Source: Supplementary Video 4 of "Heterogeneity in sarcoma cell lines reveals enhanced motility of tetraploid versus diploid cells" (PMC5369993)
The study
The authors work with cell lines grown from human sarcomas that overexpress a set of genes for cell cycle and mitosis proteins. They measure the cells' division timing, DNA content and movement, with normal human IMR90 fibroblasts as the comparison.

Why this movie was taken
To follow individual cells through successive divisions. Untreated cells were seeded on a slide carrying circular fibronectin-coated areas (CytooChips Arena), which keep them in the field. It is a single panel of transmitted light, with no fluorescent marker. The authors took cell rounding as entry into mitosis and the start of re-spreading as its end. The legend gives one image every 8 min for 4184 min; the printed clock runs from 0 to 4176 min in the usable frames. No scale bar is visible.

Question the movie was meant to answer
How long do these cells take from one division to the next, how long does each mitosis last, and how do individual cells compare?

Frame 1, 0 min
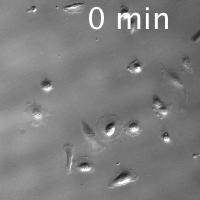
These sarcoma cells, taken from a malignant human soft tissue tumour, grow by gripping fibronectin through integrins, spreading and crawling on an actin cytoskeleton, then copying their DNA and dividing. At mitotic entry, an adherent cell normally dismantles most of its focal adhesions, while cortical actomyosin and osmotic pressure round it up and make room for the spindle. After chromosome separation and cytokinesis, the daughters flatten again. Rounding and re-spreading therefore bracket mitosis without a marker, and the interval between successive roundings gives the cycle length. The tumour lines overexpress cell cycle and mitosis genes, so the movie asks whether individual cells keep regular timing or vary.

The population is now sparse, with about fifteen cells and mostly bare substrate between them, so crowding should not yet restrain growth. Some cells are already attached and polarised: one is thin and spindle-shaped, and its neighbour extends a broad, flat sheet, probably a lamella. Many others are compact and tall, with the strong light-and-shadow relief of thick cell bodies. So many round cells at once more likely reflects incomplete spreading after seeding than synchronous mitosis, although a single frame cannot exclude mitotic or dying cells. Rounding will mark mitosis reliably only in cells first seen spread.

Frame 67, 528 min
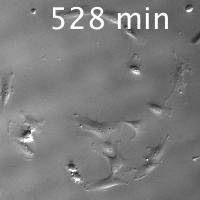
The cells have largely settled onto the fibronectin, and the first divisions are quick and staggered. One compact central cell cleaves at about 136 min into two bodies that stay rounded for over two hours, so at least one early round cell was already mitotic. Most of the others simply flatten within about four to six hours and become crawling cells, which supports incomplete spreading as the main reason for the initial roundness. One upper-right cell remains compact throughout, so shape alone does not show mitosis.

The large cell at the lower edge pulls in its broad lamella and is a sphere from about 328 min, pinches into two at 392 min, and both daughters put out lamellae by 408–416 min: roughly 80 min from rounding to re-spreading. A left-hand cell rounds at 424 min and splits at 464–472 min. At the lower left, a flat cell collapses between 440 and 456 min and cleaves near 500 min into two knobbly, touching bodies, the cortical blebbing being common around cytokinesis. The entries fall at different times, so the cells are not synchronised. Elongated cells along the lower right curve probably follow the fibronectin boundary.

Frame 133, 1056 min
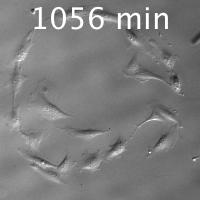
The two knobbly bodies at the lower left are daughters: both stretch out and flatten at 536–552 min, about 90 min after their mother rounded, so focal adhesions and actin protrusions are rebuilt within minutes of cytokinesis. The left-hand pair also re-attaches at around 540 min.

The persistently compact cell at the upper right shows how delayed attachment differs from mitosis. It keeps a thin skirt of spread margin until 704 min, then draws that in and becomes a smooth sphere at 712 min, splits into two at 760 min, and both daughters are spreading from about 784 min. Its mitosis therefore lasted a little over an hour, however long its body had looked compact.

Most other cells stay spread and crawl, consistent with interphase. They repeatedly extend and retract long tails and increasingly line a ring, probably because they turn where fibronectin ends. A lower-right cell shortens into a knobbly body near 856 min and is elongated again 16 min later, too brief for mitosis and therefore probably a contraction. A thick cell on the right may be starting to round, though retraction looks similar.

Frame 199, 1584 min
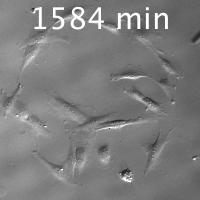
The cells keep cycling out of step: most crawl through interphase while one divides in the open. At the right margin, a thick cell draws in from 1240 min and is a sphere by 1272–1280 min with a thin strand still anchoring it above, as a retraction fibre would. It splits into two bodies at 1304–1312 min, and these are lengthening and re-attaching by about 1350 min, roughly 80 min after rounding. The thick cell seen near there at 1056 min was elongated by 1144 min, so retraction explains that earlier shape better than mitotic entry.

At the lower right, a cell still fully spread at 1576 min is a bright, knobbly ball eight minutes later, without passing through a smooth sphere. Cortical contraction or apoptosis would fit better than mitotic entry; re-spreading will decide. It appears to be the cell that has crawled there since about 330 min, which would make it undivided for some 21 hours, although it overlapped another cell from 1384 to 1488 min.

Two lower-central cells have barely moved, and one has stayed compact since 1232 min, nearly six hours. Their soft relief suggests unpolarised interphase cells with thin, hard-to-see margins, though mitotic arrest remains possible for the rounder one. Elsewhere, polarised cells now cross the interior, so the boundary guides but does not confine them.

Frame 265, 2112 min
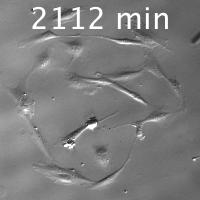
Rounding alone does not define mitosis, and the lower-right cell shows both versions. Its knobbly ball had re-extended as one spindle by 1632–1640 min, so that blebbing was reversible contraction, not division or death. The same cell then rounds smoothly at 1704 min, cleaves at 1744 min, stretches into a dumbbell and parts into two daughters by 1824 min: about 80 min from rounding to re-spreading. A spindle above it rounds at 1784 min, cleaves at 1824 min and has spreading daughters by 1840–1848 min, about an hour in all.

A left-hand cell is far slower. Round from about 1672 min, it lengthens into two lobes only at 2016–2024 min and flattens from about 2072 min. Nearly six hours before apparent cleavage suggests delayed anaphase, although the chromosomes are unlabelled and two spread daughters are not yet clear.

The two bright central bodies now joined by a strand look like sisters, but the upper rounded by about 1928 min, the lower came loose by about 1976 min, and the elongated cell between them was already there. Their blebbing could be late division or death.

The rounder lower-central cell has kept its soft relief for nearly fifteen hours, favouring non-migrating interphase over mitotic arrest.

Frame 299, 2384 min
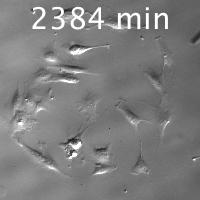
The two bright central bodies have drawn together instead of separating and re-spreading as daughters. The strand linking them, probably an elongated living cell pulled short by actomyosin contraction, shortened mostly between 2160 and 2248 min, leaving a knobbly clump by 2296 min. Blebbing has now lasted over seven hours, far longer than cytokinesis normally takes, so death of at least one body, perhaps after failed mitosis, is more likely. A thin process from the clump suggests that some cell there remains alive and attached.

On the left, the formerly round cell has become broad, thin patches, apparently two cells. That fits division after a long rounded phase, though neighbours could account for the second.

Near the top, an elongated cell has thickened since about 2312 min into a bright teardrop trailing a thin tail. It may be entering mitosis, but rear retraction during crawling would look alike; full rounding would decide. Other cells keep crawling, and the lower-central one still barely moves.

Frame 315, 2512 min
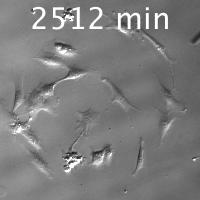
The teardrop cell near the top probably was entering mitosis, rather than just retracting its rear. Its body became a ball by 2408 min while keeping a shrinking tail, and turned knobbly and lobed at 2440–2448 min, as blebbing near cytokinesis would make it. It then lengthened but is still thick and lobed now, so re-spreading has not followed within an hour and a half of rounding, and two daughters are not resolved.

The triangular lower-right cell makes a useful contrast: it collapsed into a small blebbing body by 2472 min and was a single thin spindle by 2512 min. Transient actomyosin contraction explains this better than division.

The central clump has broken from two smooth bodies into many small lobes, further favouring apoptotic fragmentation. Its thin process now visibly reaches the flat cell above, so it may be that neighbour's tail, which weakens my earlier inference that a live cell remains in the clump.

Another cell at the top edge has just become a blebbing mass, too early to classify. The lower of the two lower-central cells contracted and now lies against its sluggish neighbour.

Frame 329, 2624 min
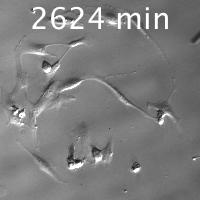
The cells are switching rapidly between adhesion and contraction, and only some of this looks like division. The top cell has probably divided: its lobed body broke up at 2536–2552 min, two bodies were spreading by 2576–2592 min, and they are now thin spindles still joined by a long thread, as sisters joined by a cytokinetic bridge would be. From its ball stage at 2408 min this took nearly three hours. The compact, lobed body below them is probably not a daughter but the neighbouring thick cell, which drew in between 2536 and 2552 min.

The lower-right cell is still a spindle at 2608 min and a small ball 16 min later. It also collapsed near 2472 min, so both roundings cannot mark successive mitoses; actomyosin contraction with loss of adhesion is likelier. The top-edge blebbing mass has apparently elongated, fitting re-spreading, but the clock hides part of it.

On the left, an elongated cell retracted into the blebbing cluster between 2552 and 2568 min. On the right, another contracted by 2584 min and stays compact; mitotic entry is possible for either.

The central clump has consolidated from many lobes into fewer, smoother ones, which weakens my apoptotic-fragmentation reading: a living cell may persist there.

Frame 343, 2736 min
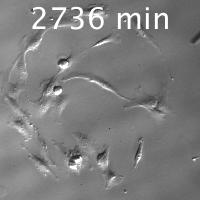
Two neighbouring cells at the upper left are now the best candidates for mitosis. The thick, elongated cell at the end of the long arching strand stayed spread until 2640 min, collapsed by 2664 min and has been a smooth ball since about 2680 min, as expected if it dismantled its adhesions and stiffened its cortex. The compact, lobed body above it has become a smooth sphere too, by about 2712 min. The two spindles nearby, probably sisters, lost their connecting thread between 2656 and 2664 min and are moving apart. That fits severing of a cytokinetic bridge, though a retraction fibre would look similar.

The left blebbing cluster and the compact right-hand cell both re-spread within about two hours, compatible with division, but daughters are not resolved. The lower-right ball again became a single spindle by 2720 min, supporting reversible contraction. The cell beside the sluggish lower-central one has crawled away. The central clump still changes its lobes, leaving its fate open.

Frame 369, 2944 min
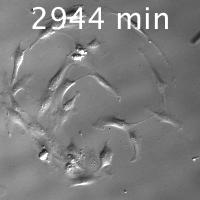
Two upper-left cells that rounded near each other leave mitosis at very different times. The lower one was still a smooth sphere at 2736 min, blebbed by 2768 min and had stretched into attached, elongated form by 2808 min. A new spindle and a curved cell at the end of the strand now occupy its place and are probably its daughters. Counting from its collapse near 2660 min, its mitosis took roughly two hours. Its neighbour stayed spherical through 2912 min and is only now two knobbly lobes, as expected at cytokinesis. At over three hours rounded, it suggests delayed anaphase, perhaps from slow chromosome attachment, though re-spreading must confirm division.

A lower-left cell rounded by 2840 min and remains a ball, making it a new mitotic candidate. The lower-right spindle contracted, blebbed and re-extended as one cell within about an hour, again without division. The right-hand patch has resolved into separate crawling cells, two joined by a thin thread, possibly sisters. The central clump has flattened into granular patches, which could be re-spreading or disintegration.

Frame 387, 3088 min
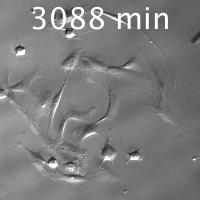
The upper-left cell with the delayed mitosis has finally left it: its knobbly lobes persisted at 2968 min, flattened around 2992 min and had become elongated, attached material by 3016 min. Smooth rounding by 2736 min puts its rounded phase at four hours or more, about twice its neighbour's, although merging with adjacent cells hides whether two daughters formed. The lower-left ball, rounded since about 2816 min, became lobed from 2952 min, and two patches lay flattened side by side by 3048 min, probably daughters after a mitosis of about three hours. One of these patches, or a neighbour beneath it, drew in at 3064–3072 min and is a ball now; a daughter could not have completed another cycle so soon.

Two new cells have rounded abruptly. The top cell collapsed between 3040 and 3064 min, and the left spindle between 3064 and 3088 min; both are now smooth, probably early mitotic, spheres. The lower-right spindle balled up again by 3040 min and is already putting out short processes, as in its earlier reversible contractions. The thread linking the two right-hand cells disappeared by 3040 min as one moved inward.

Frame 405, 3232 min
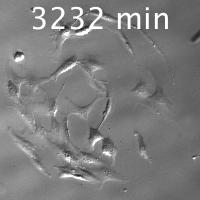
The top cell has now probably completed mitosis. It stayed a compact sphere through 3184 min, became knobbly and stretched by 3208 min, and is now a long, attached body. Rounded between 3040 and 3064 min, it took about two and a half hours, though the clock hides whether it formed two daughters. The left-hand cell, which rounded just after it, is still a smooth sphere and has probably not reached cytokinesis.

Two cells near the bottom also look as if they divided, and quickly. The lower-edge cell contracted at 3160 min, split into two lobes at 3200–3208 min and is already flattening, about an hour in all. The lower-left ball became a two-lobed dumbbell at 3120–3128 min and was elongated by 3136 min; that fits a short mitosis of a neighbour, but only contraction if it was a newborn daughter.

Other roundings reversed without cleavage. A cell at the left edge balled up at 3144–3160 min and was flat again by about 3184 min. The lower-right cell spread, balled up at 3144 min and re-extended as one spindle.

Beside the sluggish cell, a flat neighbour has drawn its body in, leaving thin, concave margins, probably actomyosin-tensed edges between remaining adhesions.

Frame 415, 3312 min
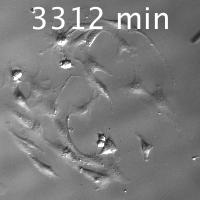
A spread upper-left cell has abruptly lost most of its adhesions. Its elongated body drew in to a teardrop by 3272 min and was a ball by 3288 min, as at mitotic entry. If it descends from the cell that re-spread there near 2808 min, only about eight hours have passed, so a very short cycle or mere contraction must be considered. The left-hand sphere has now been round for nearly four hours. It drifted toward the cell below and became angular and indented from about 3288 min, possibly starting cytokinesis, but no daughters have spread.

The lower-edge cell did divide: its two halves drew apart at 3248–3272 min, joined by a strand until about 3264 min, and both are now separate, attached cells. The upper of the two thick lower-central cells rounded by 3248 min and is now two near-equal lobes since 3296 min, most likely a quick division, though blebbing contraction is not excluded. The strand above it let go by 3272 min, probably a tail recoiling into the spindle-shaped cell above. The lower-right cell balled up by 3256 min and is re-extending as one cell again. At the top, the long body has separated into a compact end and several strips, compatible with two daughters.

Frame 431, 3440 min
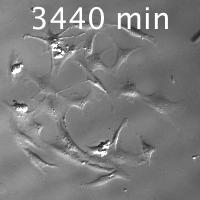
Two neighbouring left-hand cells show how differently rounding can unfold. The thick lower one lost its spread shape within 24 min and was a sphere by 3336 min; it blebbed at 3400 min and is now elongated and knobbly. That would suit a mitosis of under two hours, if two daughters spread. The upper, rounded since about 3088 min, put out one thin process by 3352 min and still shows no daughters. Its earlier indentation therefore now looks less like cytokinesis; delayed re-adhesion or mitotic exit without division are possible.

The upper-left ball was blebbing by 3336 min and joined its compact neighbour by 3376 min. That neighbour appears to have rebuilt adhesions, as long processes now radiate from the pair, but persistent blebbing leaves division unproven.

At lower centre, the two lobes part company: the upper one extended from about 3352 min into a spindle, while the other was still distinct against the neighbouring ball until about 3368 min. Division within about 100 min of rounding, with one daughter then hidden, is therefore likelier than contraction. The sluggish cell beside them rounded by 3336 min, after some 35 hours in which it was not seen to divide if its identity held, then elongated and blebbed: mitosis or contraction.

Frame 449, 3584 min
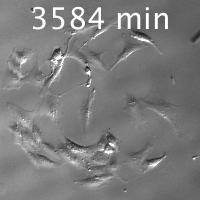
The left-hand cell that had been round since about 3088 min has finally rebuilt its adhesions. It lengthened from about 3512 min and flattened between 3536 and 3584 min into a broad, uneven sheet. Nearly eight hours rounded suggests a long mitotic delay, mitotic exit without division or slow re-adhesion; two daughters are not resolved. The cell below it resolved into two bodies at 3448–3456 min that flattened end to end by about 3480 min, a mitosis of roughly two hours.

The upper-left pair exchanged states. The blebbing cell flattened beneath its star-shaped partner, which withdrew its long processes by 3488 min, became a ball by 3512 min and was knobbly by 3560 min. This is probably contraction, or a very short mitosis if it divided.

The central spindle collapsed from its ends into a beaded string without becoming a sphere, favouring contraction or early degeneration over mitosis. The lower-central blebbing cell sorted itself into two compact lobes by about 3500 min. Late cleavage would fit, but neither lobe has re-spread, so failed re-adhesion or blebbing of one cell remain possible. The adjacent spindle drew in its upper process by 3512 min.

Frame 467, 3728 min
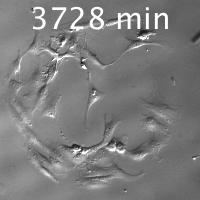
The upper-left blebbing cell is breaking up, and whether that is division or death is open. It stayed knobbly, came apart into a beaded column along its spindle-shaped neighbour by 3656 min, and resolved by 3704 min into an upper and a lower granular mass. Two separating bodies would fit cytokinesis about three hours after its rounding near 3512 min, but the many unequal beads fit apoptotic fragmentation at least as well; only smooth, spread daughters would decide.

The central beaded cell has not recovered. Its string thinned and parted after 3656 min, leaving one compact remnant above and another apparently stuck to the spindle below, which favours degeneration.

The two lower-central lobes persist as small, touching, compact bodies, while a neighbour along the arc has thickened and blebbed since about 3656 min. The upper-right spindle collapsed by 3608 min and has been lobed since 3656 min, without spread daughters: mitosis or contraction. The right-hand cell thickened and flattened within about an hour, and the lower-right cell contracted and re-extended singly again, so both probably contracted reversibly.

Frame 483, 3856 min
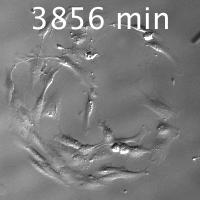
Contractile tension is breaking long processes between the upper cells. The arching cell whose thin strand reached the upper-right spindle let go between 3768 and 3792 min and recoiled into a short, bright body. That body is now small and lobed, and the speed of collapse fits actomyosin contraction after adhesion loss better than mitotic rounding. The compact central remnant disappeared into the same area, so the two may be mixed together. The spindle below it has become thin and beaded, leaving its viability uncertain.

The lobed upper-right cell re-extended as one spindle by 3752 min, favouring contraction over division, but was a ball by 3816 min and remains one, making it a fresh mitotic candidate.

At the upper left, the lower mass now lies flat but grainy against the spindle, and the upper one is only scattered small lobes. Neither looks like a smooth, crawling daughter, which favours fragmentation. The neighbouring spindles have separated, and the upper now extends inward. Along the lower-central arc, the neighbour that had blebbed re-spread by 3816 min as one broad spindle, fitting contraction, while the two compact bodies beside it stay rounded.

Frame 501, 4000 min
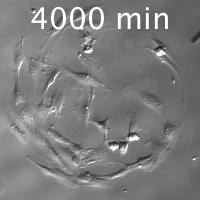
Contraction is now spreading through the lower-central group. Two thick, touching cells there stay compact but become wedge-shaped from about 3928 min. The elongated cell beside them thickens after 3928 min and is a short body on a thin upward process by 3976 min. Its anchored process and angular form suit an actomyosin-driven pull on remaining adhesions better than mitotic rounding, although early mitosis is possible.

The upper-right ball lost its long strand between 3904 and 3928 min, slid onto the neighbouring spindle and put out new processes. Its body has nevertheless stayed rounded for about three hours without cleaving, so delayed mitosis and slow re-attachment both remain possible.

The upper-left spindle has crawled inward behind an advancing front, drawing its rear away from the left-edge cell. The central beaded spindle has gained a long upper process, which hints that it is alive. The lobed cluster above stays granular without re-spreading, probably degenerating. The lower-right cell has flattened again without resolved daughters.

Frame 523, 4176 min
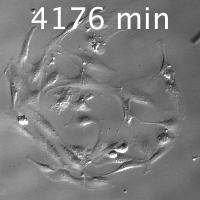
The lower-central cells trade adhesion for contraction in opposite directions. The cell on the thin upward process has re-spread by 4088 min, then stretches into a three-armed form. Its lower attachment fails after 4144 min and the upper end recoils, which supports contraction over mitotic entry. Its two companions lose their wedge shape and round up by 4088 min; touching and compact for many hours, they may be sisters that never re-adhered.

The upper-right cell, a ball since about 3816 min, becomes two-lobed at 4016–4040 min and then flattens from about 4096 min while sliding along the boundary. That fits cleavage after more than three hours, although one lobed, re-attaching cell would look alike. At the left edge, a granular cell draws in between 4088 and 4120 min and ends as a ball, a fresh mitotic candidate that the recording cuts off. The central beaded spindle breaks into separate beads from about 4080 min, which now favours degeneration.

Across the movie, early mitoses took about an hour to an hour and a half, and later ones from about one hour to six or so. No lineage was followed securely between two divisions, so the cycle length has only lower limits: roughly 23 hours without dividing for one lower-right cell, if its identity held.

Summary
These sarcoma cells alternate between adhesive crawling and contraction, and division uses the same machinery: cells weaken their adhesions, stiffen the cortex, round up, then re-spread. About fifteen sparse cells started, many still unspread; most flattened onto the fibronectin within four to six hours. Divisions came out of step from the start, with cleavage at about 136, 392, 470, 500 and 760 min, then 1308, 1744 and 1824 min. By about 1056 min, crawling cells lined a ring, probably the fibronectin boundary; the paper's normal fibroblasts, filmed on the same kind of slide, line one too.

From about 1670 min, mitoses became less uniform: some still took an hour, others several. Other roundings ended with a single spindle re-extending, fitting reversible actomyosin contraction. A central clump blebbed for over seven hours from around 1936 min, then changed shape until its fate was unclear; upper-left and central cells later broke into beads and probably degenerated. By 4176 min the area held visibly more cells, supporting net growth, although overlap, loss and cells moving in from outside prevent a reliable doubling time.

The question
Cycle length is answered only by lower limits: I followed no lineage securely between two divisions. A lower-right cell seems to have crawled undivided from about 330 min until it rounded at 1704 min, roughly 23 hours, and a sluggish lower-central cell from 1232 to 3328 min, roughly 35 hours; both passed close to neighbours, so identity is likely, not certain.

Mitotic duration is answered better. From rounding to re-spreading, six early mitoses with two visible daughters took about 60–90 min (lower edge 328–408, lower left 448–536, upper right 712–784, right margin 1272–1350, lower right 1704–1784, right spindle 1784–1844). Two fibroblast mitoses I timed in the control movie took about an hour. Later ones varied: about one hour (lower edge, 3160–3216), two to two and a half (upper left, 2660–2800; left, 3336–3450; top, 3064–3208), about three (top, 2408–2580; lower left, 2816–3000), more than four (upper left, 2712–2992) and over six (left, 1672–2072). Some of these later daughters were unclear, and one left-hand cell stayed round nearly eight hours (3088–3584) without proven division. Individual cells therefore differ widely, mainly late in the recording.

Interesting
1. The lower-right cell balled up and re-extended singly near 2472, 2624, 3040, 3144 and 3256 min, and another lower-right cell did so at 1584–1632 min only about an hour before a genuine mitosis. Such contractions, perhaps RhoA–ROCK driven, could inflate mitosis counts. I am confident of the behaviour. A histone reporter would exclude mitosis; ROCK inhibition should stop it.

2. The uniform early mitoses and the long, uneven later ones suggest that something changes over three days: inherited chromosome errors delaying the spindle checkpoint, or stress from light and ageing medium. Slow re-adhesion could also add time. Confidence in the mechanism is low. Histone and cyclin B reporters would separate mitosis from re-adhesion; MPS1 inhibition should shorten only checkpoint delay; fresh cells filmed with less light would test stress.

3. Cells lined the ring and, by 4176 min, formed smooth arcs and long links; earlier strands snapped and recoiled. The cells probably share tension through the boundary, neighbours or both. I am confident of the alignment, moderately so of tension. Labelled fibronectin, laser cutting and traction microscopy would test it.

